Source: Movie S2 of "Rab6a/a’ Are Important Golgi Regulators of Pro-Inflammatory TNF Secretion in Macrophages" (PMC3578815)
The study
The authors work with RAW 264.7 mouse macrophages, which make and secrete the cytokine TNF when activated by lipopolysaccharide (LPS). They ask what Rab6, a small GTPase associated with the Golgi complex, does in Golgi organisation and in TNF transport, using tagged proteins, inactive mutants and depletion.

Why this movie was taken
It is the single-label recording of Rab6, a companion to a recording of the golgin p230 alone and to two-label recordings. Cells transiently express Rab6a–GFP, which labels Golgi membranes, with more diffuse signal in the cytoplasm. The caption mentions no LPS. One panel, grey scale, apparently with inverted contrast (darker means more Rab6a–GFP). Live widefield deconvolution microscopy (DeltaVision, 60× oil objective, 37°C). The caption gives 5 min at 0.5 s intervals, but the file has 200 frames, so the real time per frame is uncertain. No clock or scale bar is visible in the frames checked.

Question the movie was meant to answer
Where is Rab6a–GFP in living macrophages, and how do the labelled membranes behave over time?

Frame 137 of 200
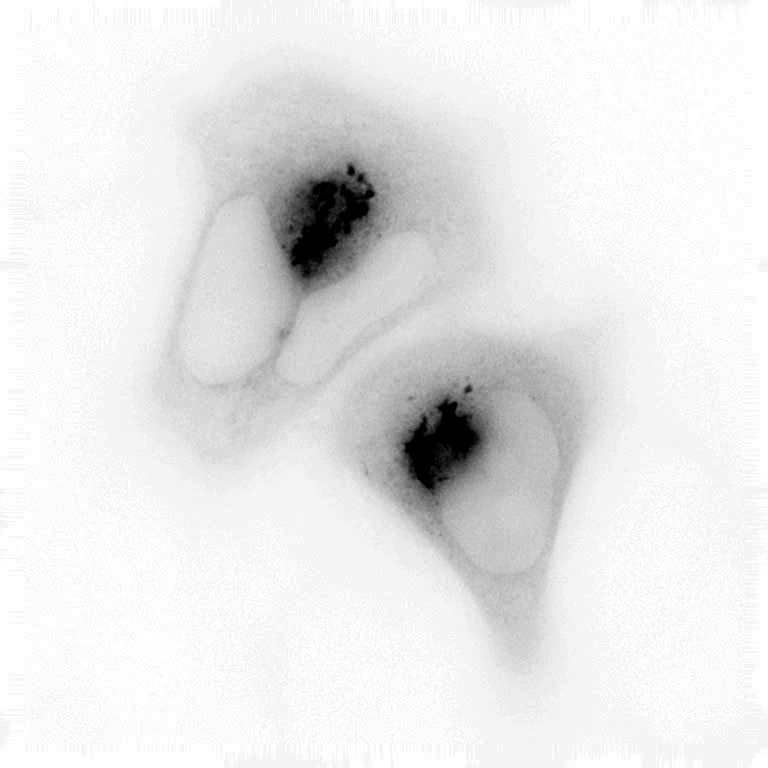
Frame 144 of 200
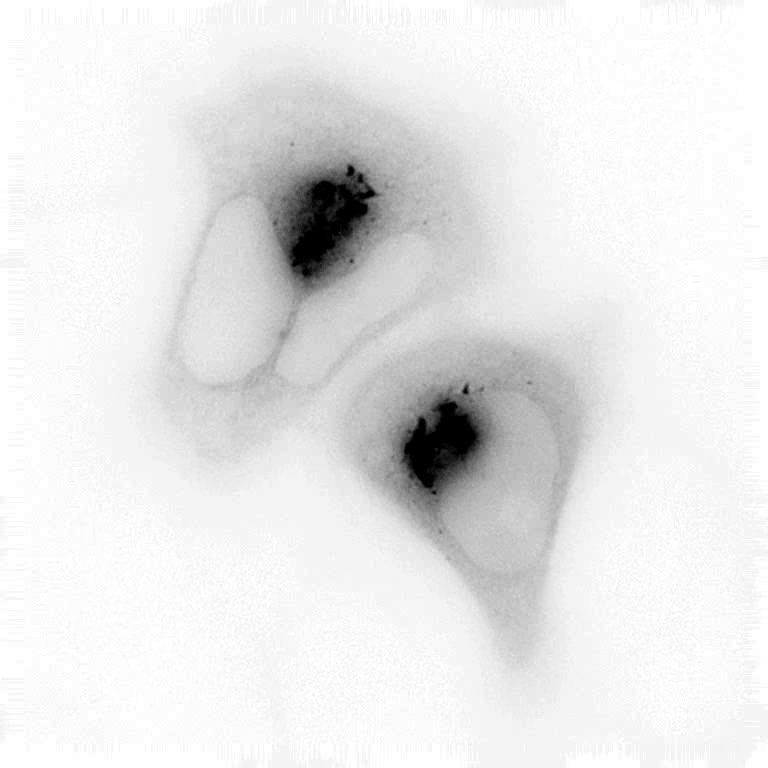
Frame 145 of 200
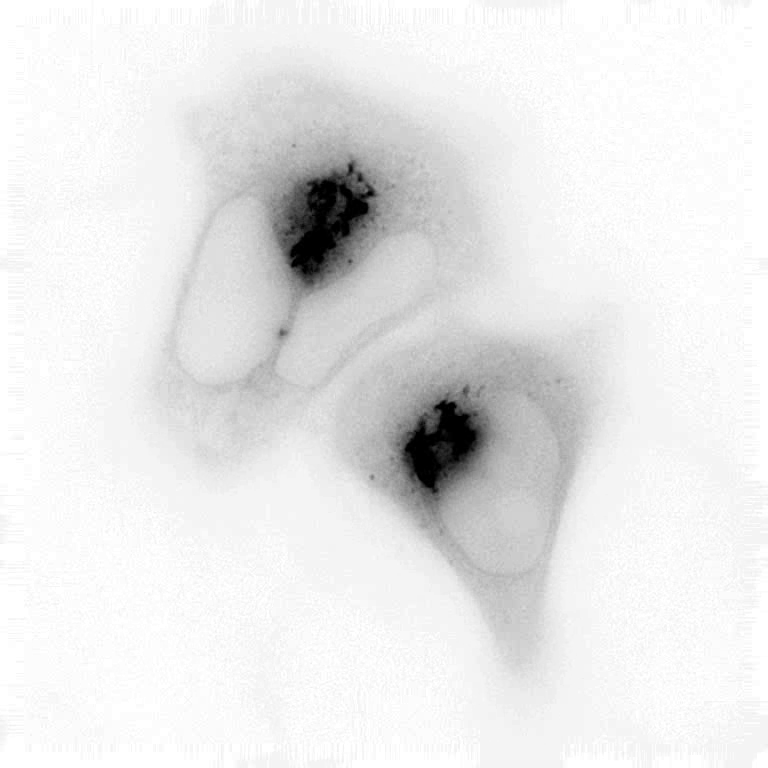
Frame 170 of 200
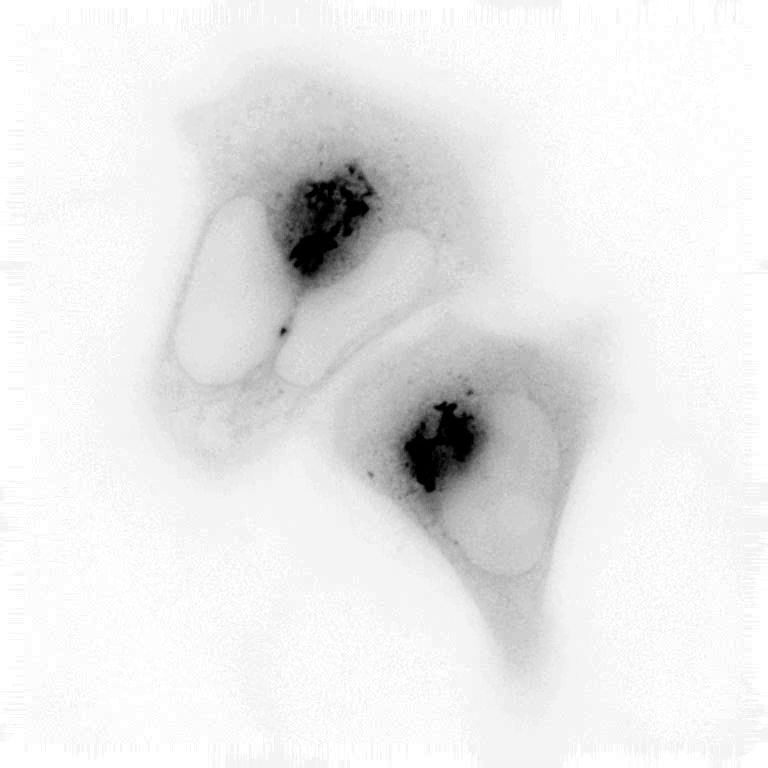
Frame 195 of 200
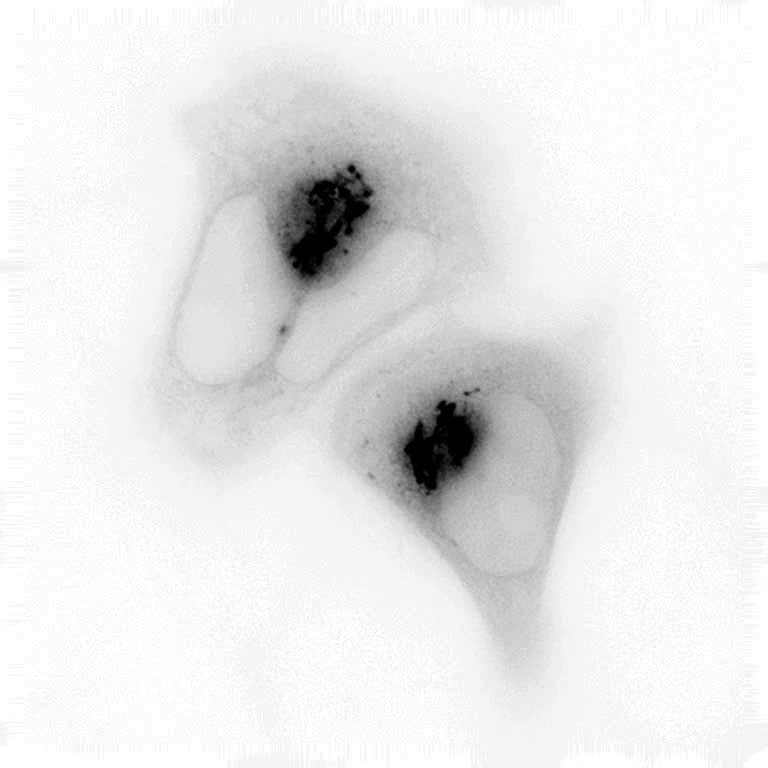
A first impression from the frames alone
One carrier travels from beside the Golgi to the cell margin, then stays parked for about 50 frames without disappearing. Seen: an elongated carrier is in transit at frame 131 and near the margin by 137. After a focal blur, a discrete spot lies there from 145 to 195, shifting by no more than about its own width and sometimes elongating (177–182). No spread or loss of signal is seen. Known: Rab6 and its effector ELKS support docking of secretory carriers before fusion. Inference: a long docked state in a macrophage with no LPS mentioned could mean that fusion is limiting when cargo or signal is lacking. It could also be an endosome, or a carrier held back by overexpressed Rab6a.

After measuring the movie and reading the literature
Rab6 carrier reaches cell margin and stays
In one cell of one movie, a small Rab6-labelled membrane carrier runs to the edge zone of a macrophage, turns along the margin and then jiggles in one place for at least 51 frames, but the movie cannot tell whether it is docked for secretion.

What cannot be decided comes first: no membrane, fusion, cargo, ELKS or endosome signal was recorded, so docking and any role of missing LPS are untested.

What is seen is one carrier in one cell. A Rab6a-positive spot is first distinguishable outside the Golgi in frame 126; its budding is not seen. It moves about 6 px per frame, meets the margin near frame 134, turns along it and slows to about 1 px per frame by frame 138.

The weak link is frames 141-144, when it is lost in background. Focus explains this: sharpness falls and then steps up at 145, and an unrelated dot in the other cell doubles in contrast in that frame. The step might have uncovered something else. But the carrier had already stopped about 5 px away, the site held nothing comparable before, and the margin band of this cell has almost no other spot so bright: 0.01-0.06 per frame earlier, about one, the parked spot itself, later. I put the same object at 88%. A fainter forerunner used the same route and moved on.

From 145 to 195 it stays within 8 px of its mean while the field drifts less than 1 px, with no loss of signal. It wanders more than its own width, and its mean squared displacement keeps rising, which fits loose holding better than rigid docking. Frame 196 brings another focus step, so the end is unknown. Dwell is at least 51 frames, 25 or 77 s depending on the true interval.

Is it typical? Of four directed runs found automatically in this movie, this is the only one followed by a long stay; 0 of 2 companion movies with active Rab6 show an equal one at the margin, with one doubtful inner example. An unstimulated S3 spot vanished after about 17 frames and an LPS one lasted about 8: too few to compare. Fainter spots in this movie also persist 31-47 frames.

A loosely tethered or paused carrier is the simplest cause, inferred at 55%; an endosome or an overexpression effect remains open.

Passages read in the source paper count carriers leaving the Golgi and report no arrival or dwell. Its Fig. 7A is frame 168, with this spot printed but unmarked; Figs 1 and 5 are fixed cells. Rab6 vesicles immobilising at cortical ELKS sites is already established, as is long-lasting association at melanosomes. What is left is one timed example in a macrophage.

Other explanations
1. Different object uncovered at frame 145, about 12%. A fainter spot (peak 15.9 falling to 7.2) ran ahead on the same route in frames 128-132, passing (366,476) and moving on to (370,482); it could be the parked one, but was much weaker.
2. Endosome or other non-secretory compartment, or delivery to a recycling endosome, about 25%. Fits a long stay without loss and the wandering; no marker.
3. Overexpressed Rab6a-GFP delaying fusion, about 10%; no expression series.
4. Fusion limited by lack of LPS or cargo, about 4%: no readout, one event, censored end; and the unstimulated S3 spot vanished after about 17 frames, which speaks mildly against a general block.
5. Focus or deconvolution artefact: rejected for the spot (51 consecutive frames), but focus does create the gap, the sharp onset and the loss at 196.

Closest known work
Nearest opened: PMC5399970 (review): Rab6A vesicles immobilise and fuse at cortical LL5beta/ELKS sites and accumulate peripherally without ELKS. Same: a Rab6 carrier stops near the cortex. Differs: fusion and site markers, not macrophages.
PMC5474736 (opened): RAB6 vesicles move rapidly to melanosomes and make 'long-lasting' associations, with fewer pauses after ELKS loss. Same go-and-stay behaviour; different target and cell.
PMC6605799 (opened): RAB6 carriers, including TNF cargo, go to hotspots near focal adhesions; cites peripheral Rab6 structures there.
PMC7710357 (opened): Rab6 signal disappears at fusion, not seen here while in focus.
PMC11406995 (opened): Rab6a vesicles accumulate near the plasma membrane in uninfected cells.
Left as new: only one timed example in a macrophage. No measured dwell in macrophages was found in the searches made; the primary papers cited by these for docking (2007, 2011) were not opened.

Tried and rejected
First linker jumped to noise near (384,426); its steps, spread and masses are discarded for a check. First upper-dot window was misplaced; corrected in a check. Averaging frames 141-144 gave no signal above neighbours. Parked contrast does not follow the upper dot within 145-195 (correlation 0.04), so the dot is a good reference for the large focus steps only. No near-duplicate frames. Long stays are not unique: other S2 spots (median peak 14-18) last 31-47 frames, plus brighter Golgi-side ones and the upper-cell dot; none has a clearly seen arrival. The directed-run linker finds this carrier but loses it at frame 139, as expected from the gap, so it undercounts stays across focus changes.

